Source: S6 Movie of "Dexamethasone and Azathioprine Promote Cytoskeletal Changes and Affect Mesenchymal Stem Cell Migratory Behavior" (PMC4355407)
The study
The authors isolate mesenchymal stem cells from human term chorionic membrane, culture them for 24 h or 7 days with one of two drugs used for inflammatory bowel disease, azathioprine (1 μM) or dexamethasone (10 μM), or with the matching vehicle, and examine viability, shape, actin, adhesions and movement.

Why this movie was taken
It is the vehicle control for dexamethasone. Cells were kept for 7 days in standard medium supplemented with the dexamethasone vehicle (low-glucose DMEM, no drug), then detached with trypsin, replated on fibronectin-coated (2 μg/ml) glass-bottomed dishes for 1 h and filmed. Single panel, phase microscopy, 10x objective, no fluorescent marker. The coloured dots and lines are overlaid on individual cells and appear to be tracks of their positions; the paper does not explain these colours. One frame every 10 min for 20 h; the printed clock runs from 01:00 to 21:00, apparently hours:minutes. No scale bar is visible.

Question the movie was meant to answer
How do cells exposed to the vehicle alone for 7 days behave after replating, and how fast and how far does each one move?

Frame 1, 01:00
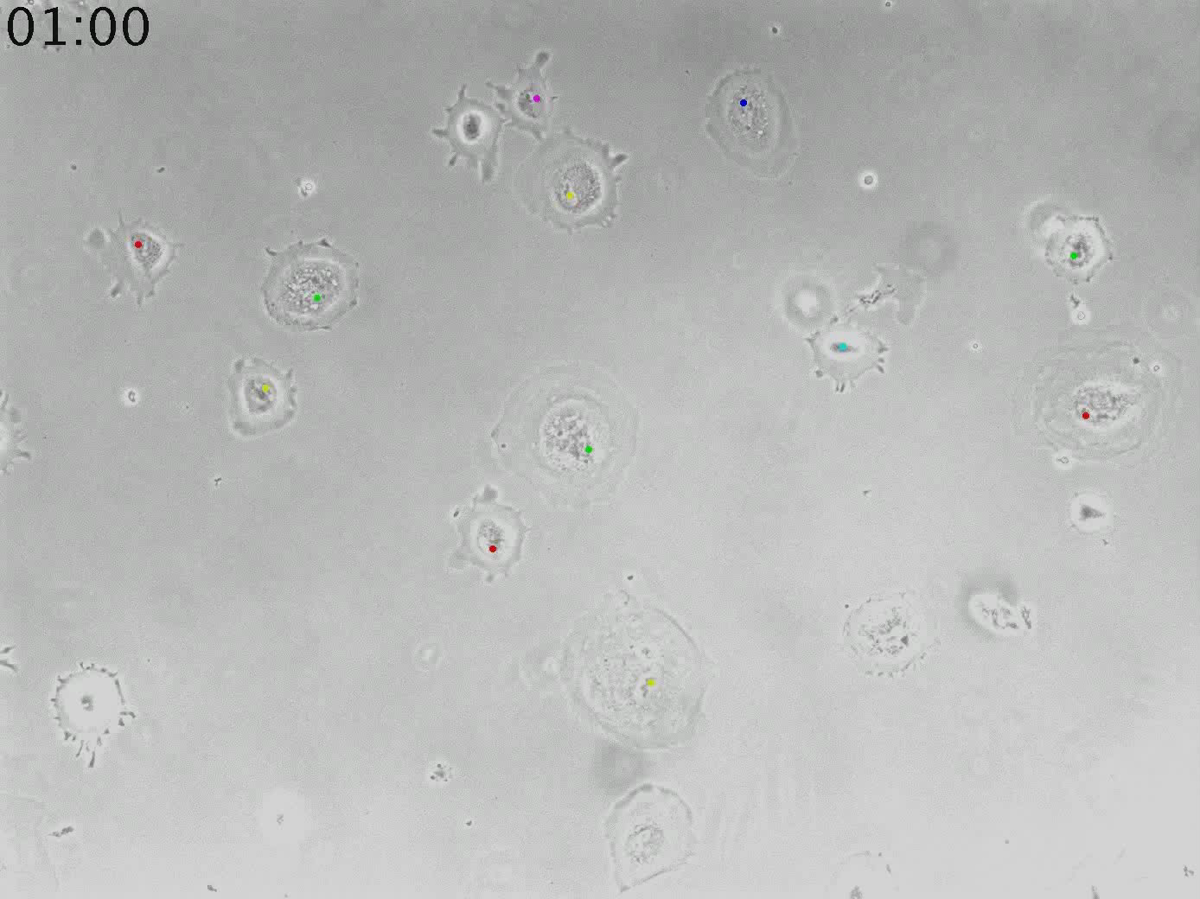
These are mesenchymal stromal cells from human chorionic membrane, stripped from their old adhesions by trypsin and now rebuilding them on fibronectin. In adherent cells generally, integrins bind fibronectin and link it to actin; branched actin assembly pushes out a thin lamella, new adhesions hold it, and myosin II pulls on them. A cell migrates once this symmetry breaks, with protrusion confined to a front and adhesions released at a rear. The movie asks how far and how fast the cells get through this after 7 days in vehicle alone, giving the baseline against which dexamethasone is judged.

At 01:00 the cells have attached but mostly have not polarised. The largest have spread evenly, with a thin lamella encircling a thick, granular centre where the nucleus and organelles sit. Smaller cells are ringed by short spikes and blunt projections, probably retraction fibres or early adhesive protrusions; a single frame cannot tell whether they are extending or withdrawing. A few rounded, out-of-focus bodies probably lie above the substrate and may be unattached or dying cells. This range of spreading suggests that the cells differ in size or in how quickly they re-adhere. Most are well separated, so early movement should largely reflect each cell's own machinery, and no displacement can be read yet.

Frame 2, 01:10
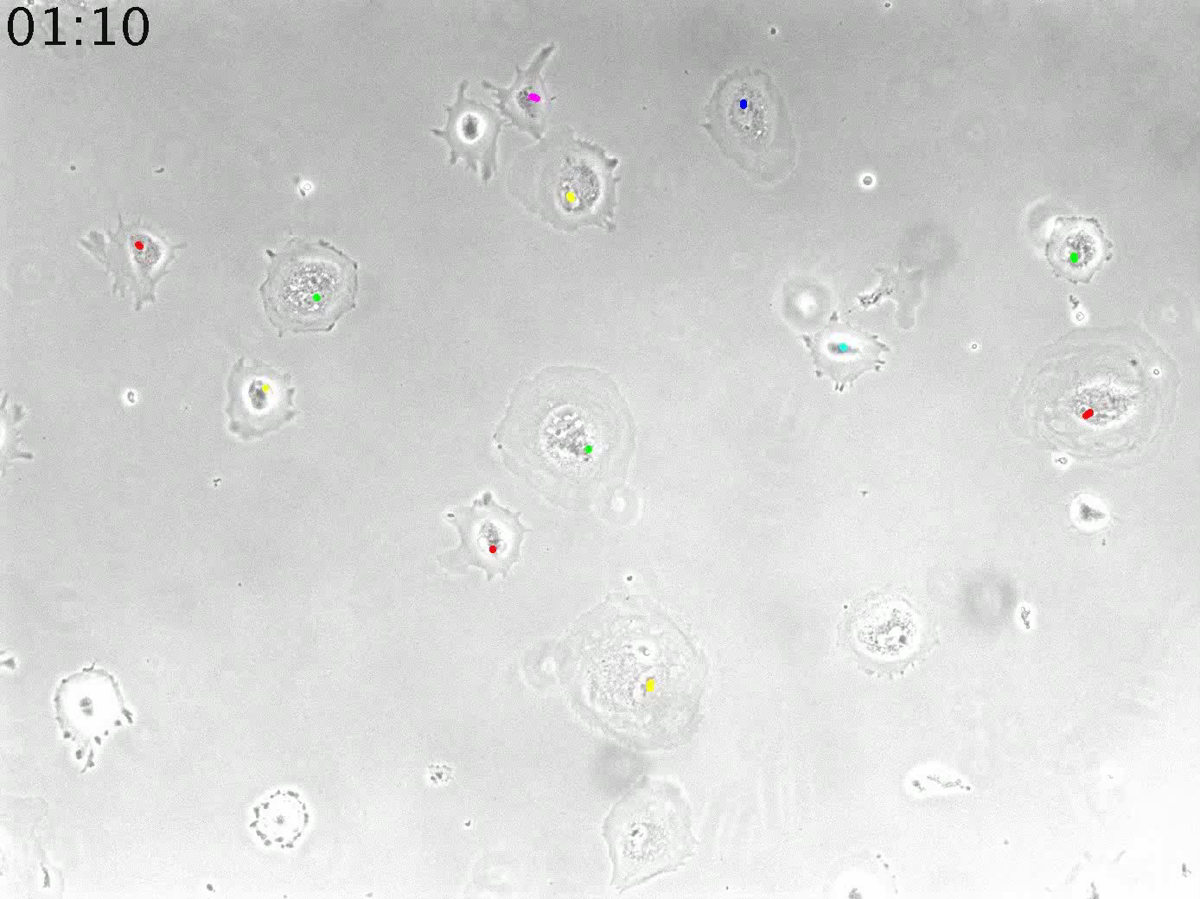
The spiky cells are now pushing out membrane at selected sites while their centres stay almost still, an early step toward polarity but not yet migration. The small cell touching a large spread neighbour draws one blunt projection out into a longer, tapered process. An isolated spiky cell splays a projection into a small fan, and another widens a thin lamella on one side. So at least some of the projections left open earlier are extending, probably by local actin assembly that new fibronectin adhesions will either hold or fail to hold. The large cells keep their encircling lamella, and the tracks barely lengthen.

Attachment is also still under way: a blurred body low in the field is now a sharp, round cell ringed by small dark projections, so it has probably just settled, although a focus shift could contribute. A bright body on the opposite side has left its place, leaving only a fragment, which suggests that it was loosely held.

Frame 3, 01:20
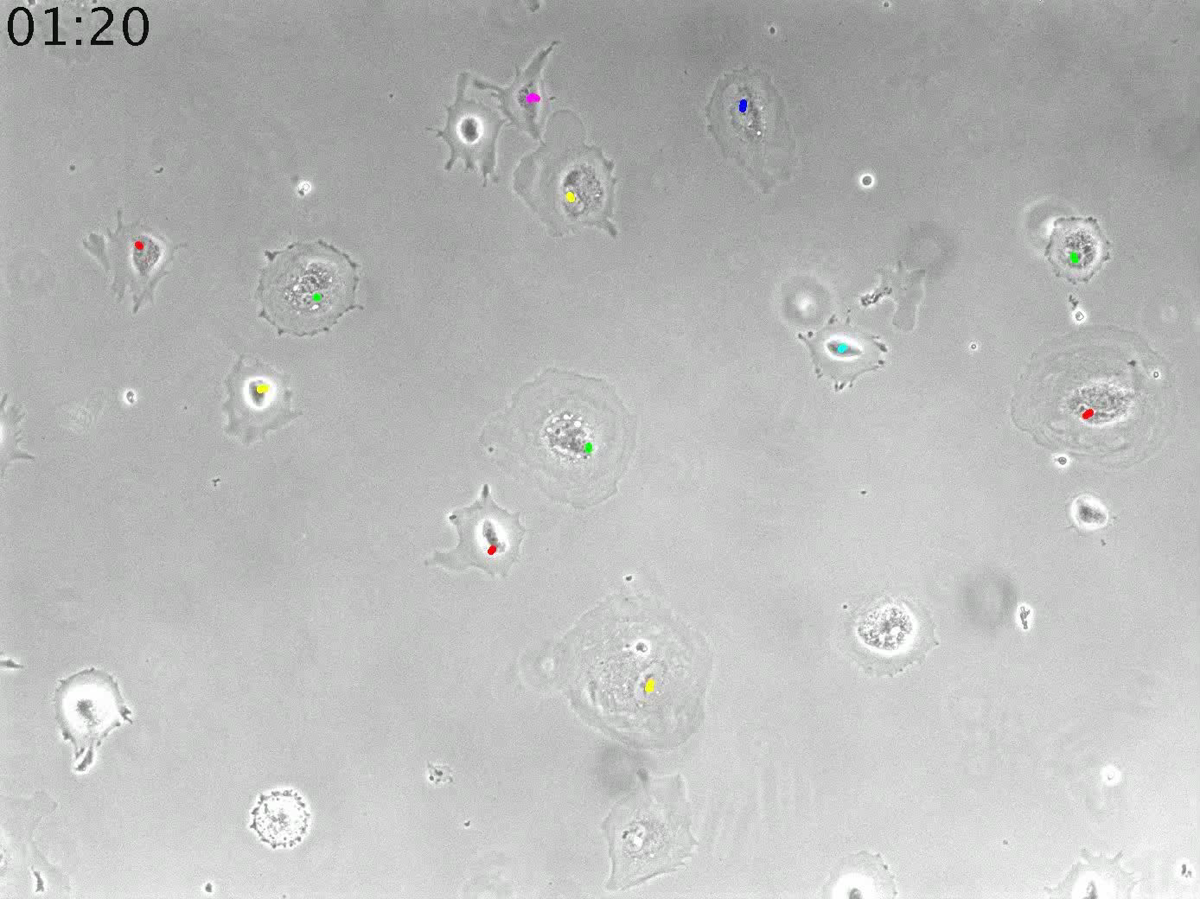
The cells are converting patchy early contacts into broader lamellae, and some are becoming asymmetric, but their centres still hardly move. The thick cell with a beaded margin now shows a thin, nearly continuous skirt around its bright body, and its beads are less distinct. Probably actin-driven membrane is spreading between early contact points, although a slight focus change may sharpen the effect. Its newly settled neighbour remains round and ringed by projections, so the cells are not re-adhering in step.

The fan noted earlier on an isolated spiky cell has lengthened into a tapered process, with concave edges between its projections. Such edges suggest that the tips are anchored while actomyosin tension draws the membrane inward between them. The spread cell in the cluster sends a smooth, rounded lobe toward its small neighbours, and the large central cell extends its lamella on one side. Large cells can therefore break symmetry too, but short tracks show that protrusion has not yet become sustained migration.

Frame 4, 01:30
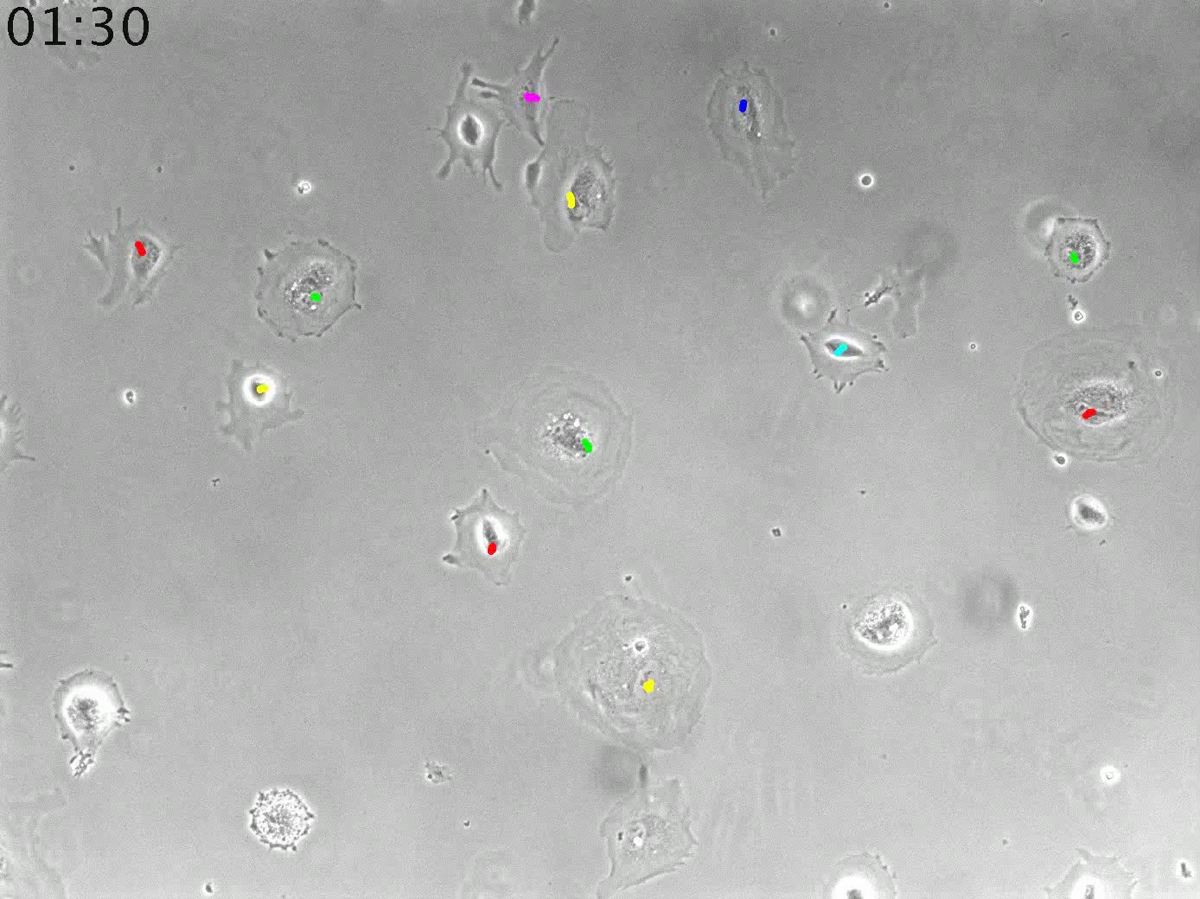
The cells are now testing protrusions and withdrawing some of them, so edge retraction has joined spreading. The clearest case is the small cell below the large central one: its long side process has shrunk to a short, dark stub, while its opposite lower margin reaches slightly further out. Probably that process's adhesions did not hold against actomyosin pull.

The spread cell in the cluster is also redistributing its edge. Its lobe between the small neighbours has lengthened and narrowed, a second rounded lobe has emerged at the opposite end, and the flank between them has drawn in and thickened into a dark fold. Two opposed lobes suggest competing fronts, so this cell has not settled on a direction, and its centre shifts only slightly. Its untracked small neighbour has become narrower with longer, more tapered arms, consistent with tension between anchored tips.

The largest cells keep broad lamellae around nearly stationary centres, and the round, spiky cell remains barely spread.

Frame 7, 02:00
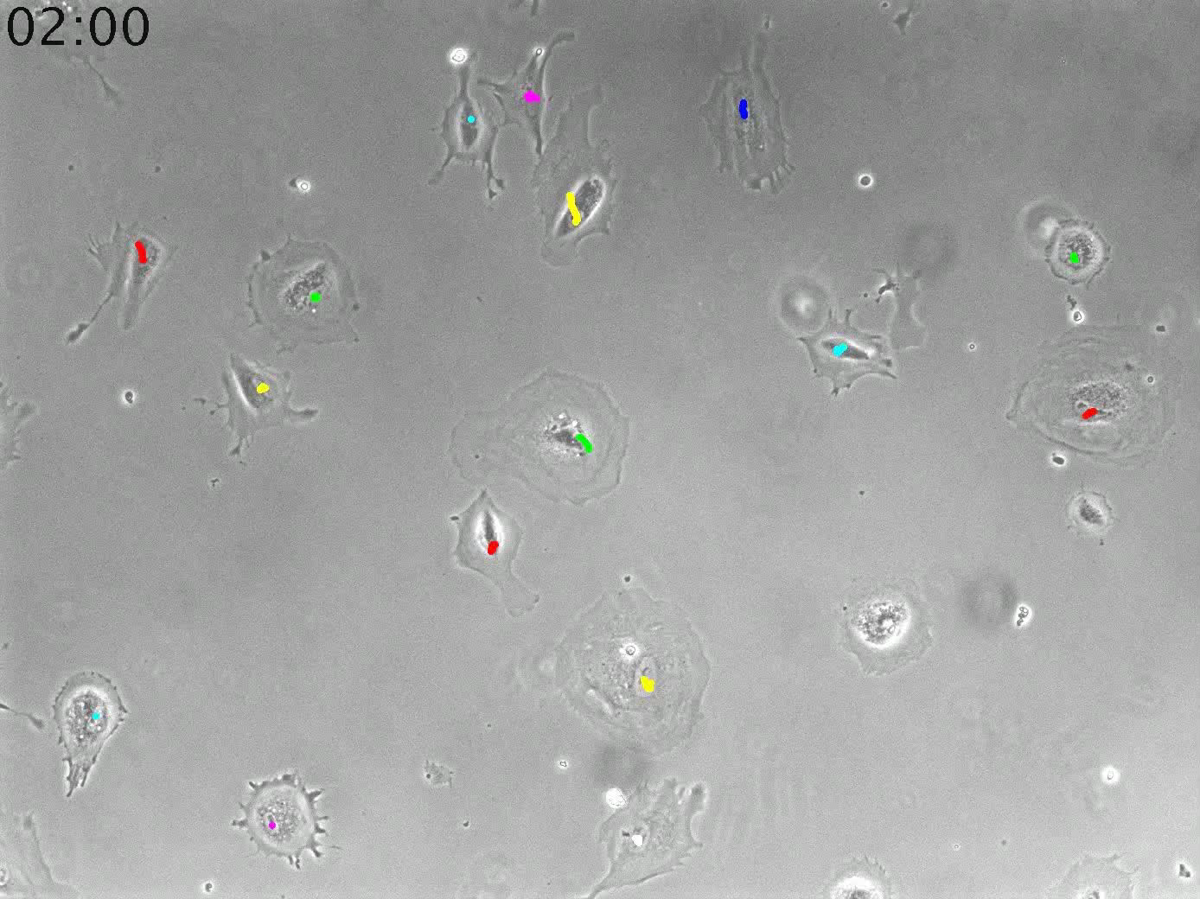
The cells are now turning exploratory edges into sustained protrusions, and their bodies are flattening behind them. The small cell below the large central one pushes its lower margin steadily into a broad, round-tipped lobe, so the side it favoured after losing its side process is holding, probably through new fibronectin adhesions. Its body stays put, so traction has not yet pulled it forward.

The cluster cell goes further: its body narrows, thickens and shifts toward the lower lobe, lengthening its track. The upper lobe stays extended, so the contest between fronts is tilting but unsettled. The large central cell's side lamella draws in, forms a dark, ruffle-like edge, then flattens and advances beyond its former limit, consistent with failed and renewed adhesion.

Late spreaders are catching up. The round, spiky cell widens, loses its bright granularity and grows longer projections, while the bright-bodied cell on the same side flattens and extends a process.

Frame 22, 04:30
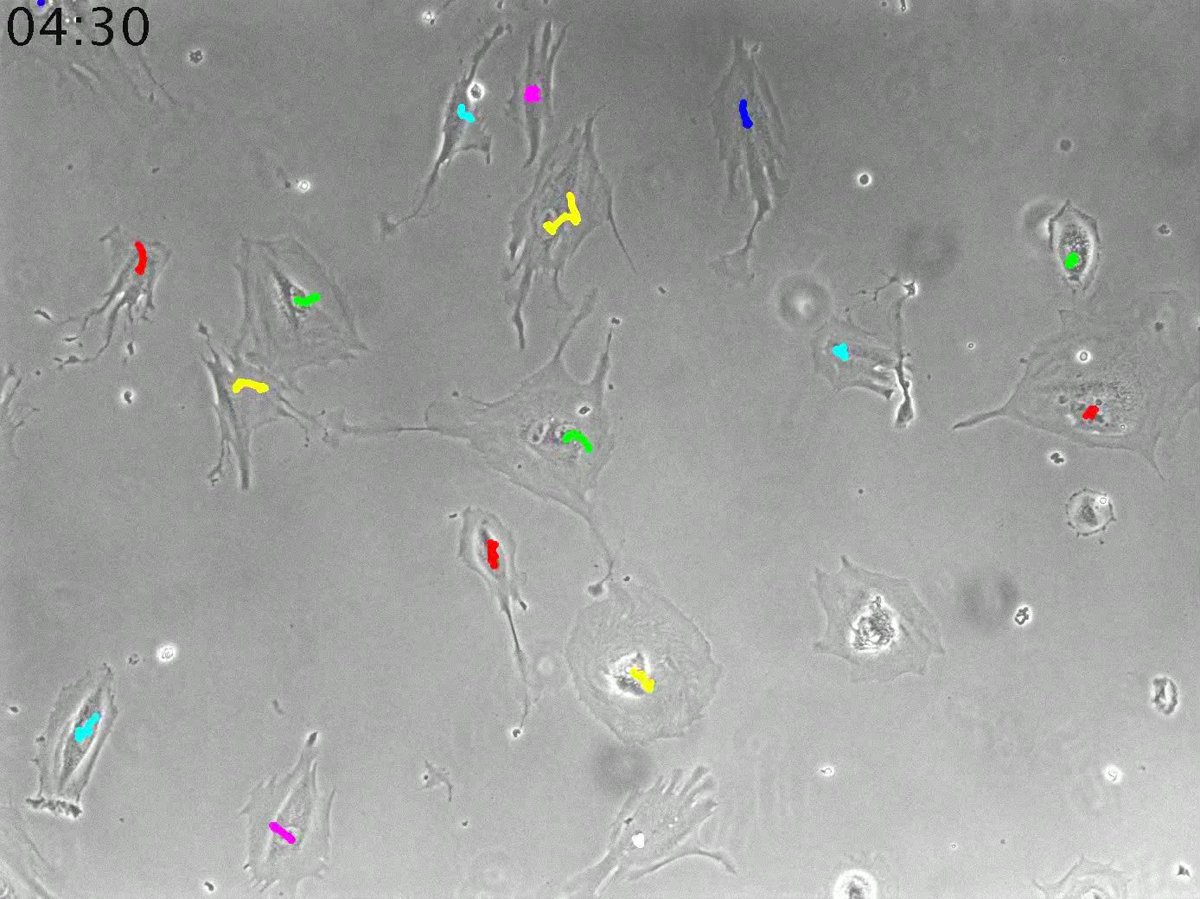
The cells are passing from even spreading to tension-shaped, multipolar forms, but most still make little net progress. The large central cell shows this best: its round lamella breaks up into long processes, first toward the large neighbour below it, later upward and toward the cell beside it, which it now appears to touch. Its edges turn concave between these tips. Probably actomyosin draws in membrane between the adhesions that hold, while actin and microtubules support the processes. Pulling several ways at once would explain why its body shifts only slightly.

The large cell on the opposite side also becomes angular with one long process, and the round, spiky cell finally spreads and elongates. The large cell below the central one stays discoid, so symmetry breaking remains asynchronous.

The small cell's lower lobe, which I read as a holding front, quickly narrowed to a thin stalk; its tip fan later shrank, and the body never followed. Long protrusions therefore need not produce migration.

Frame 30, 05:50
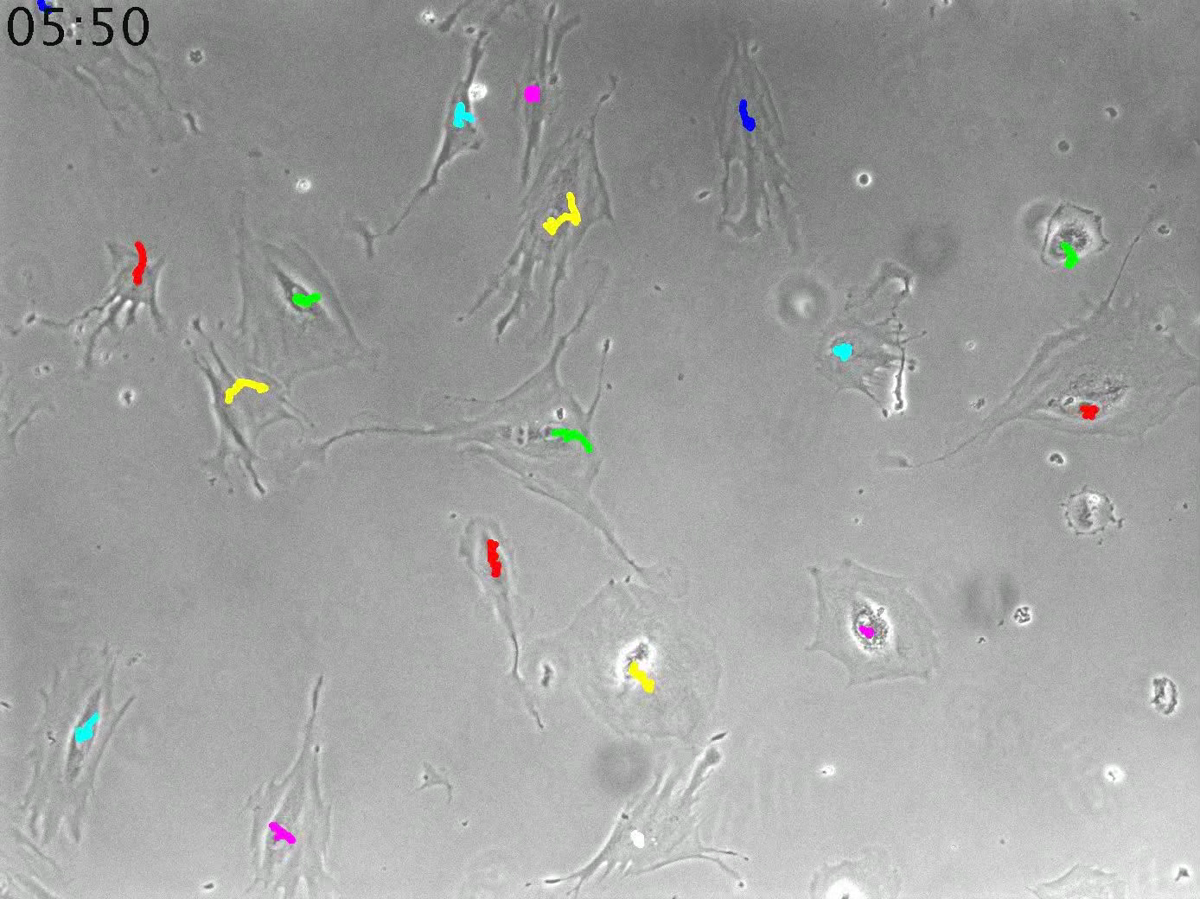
The cells now hold branched, tense shapes while remodelling the process tips, so their edges are far more active than their bodies are mobile. The central cell's lower process thickens, while its tip repeatedly fans out, collapses to a knob and fans again. On meeting the discoid neighbour, it ends up spreading beside that cell's margin rather than clearly over it. This may be contact-guided probing or local contact inhibition, though phase contrast cannot rule out thin overlap. The process toward the smaller cell persists but no longer clearly touches it; that cell narrows and shifts slightly away, a weak hint of contact inhibition.

The small cell's long process cycles similarly while its body barely advances, probably because adhesions turn over before transmitting enough traction. The large angular cell draws out thin opposing arms around a nearly fixed centre, consistent with balanced pulling. Spreading remains asynchronous: the discoid cell and a small round, spiky one have yet to elongate.

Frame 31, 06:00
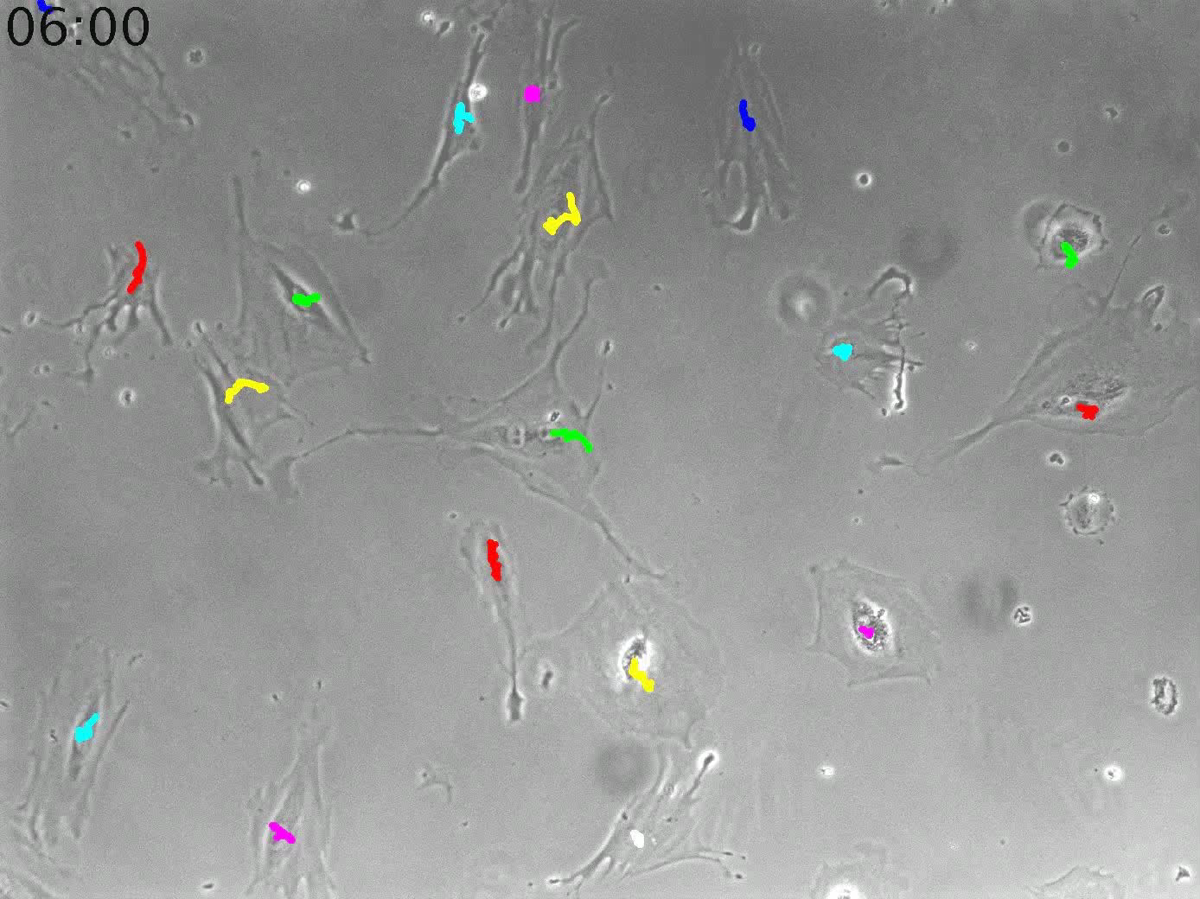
The cells keep remaking their process tips faster than their bodies can follow. The central cell's long lateral process pushes its fan forward until it nearly meets the small cell ahead, whose lower end also spreads little fans; contact is not yet clear. Its thin upward spike, by contrast, persists as a taut strand ending in a small knob, so that tip is probably still anchored. Its lower process again narrows beside the discoid cell. Ten minutes is thus enough for one cell to extend one arm and draw in the fan of another while a third holds, yet its centre hardly moves.

The small cell's long stalk loses its fine tip and now ends in a knob, consistent with adhesion loss and recoil. The large angular cell thickens its thin arm into a broader process. The discoid cell has gained a lower corner, perhaps starting to break symmetry. Only the branched cell at the far side clearly extends its track.

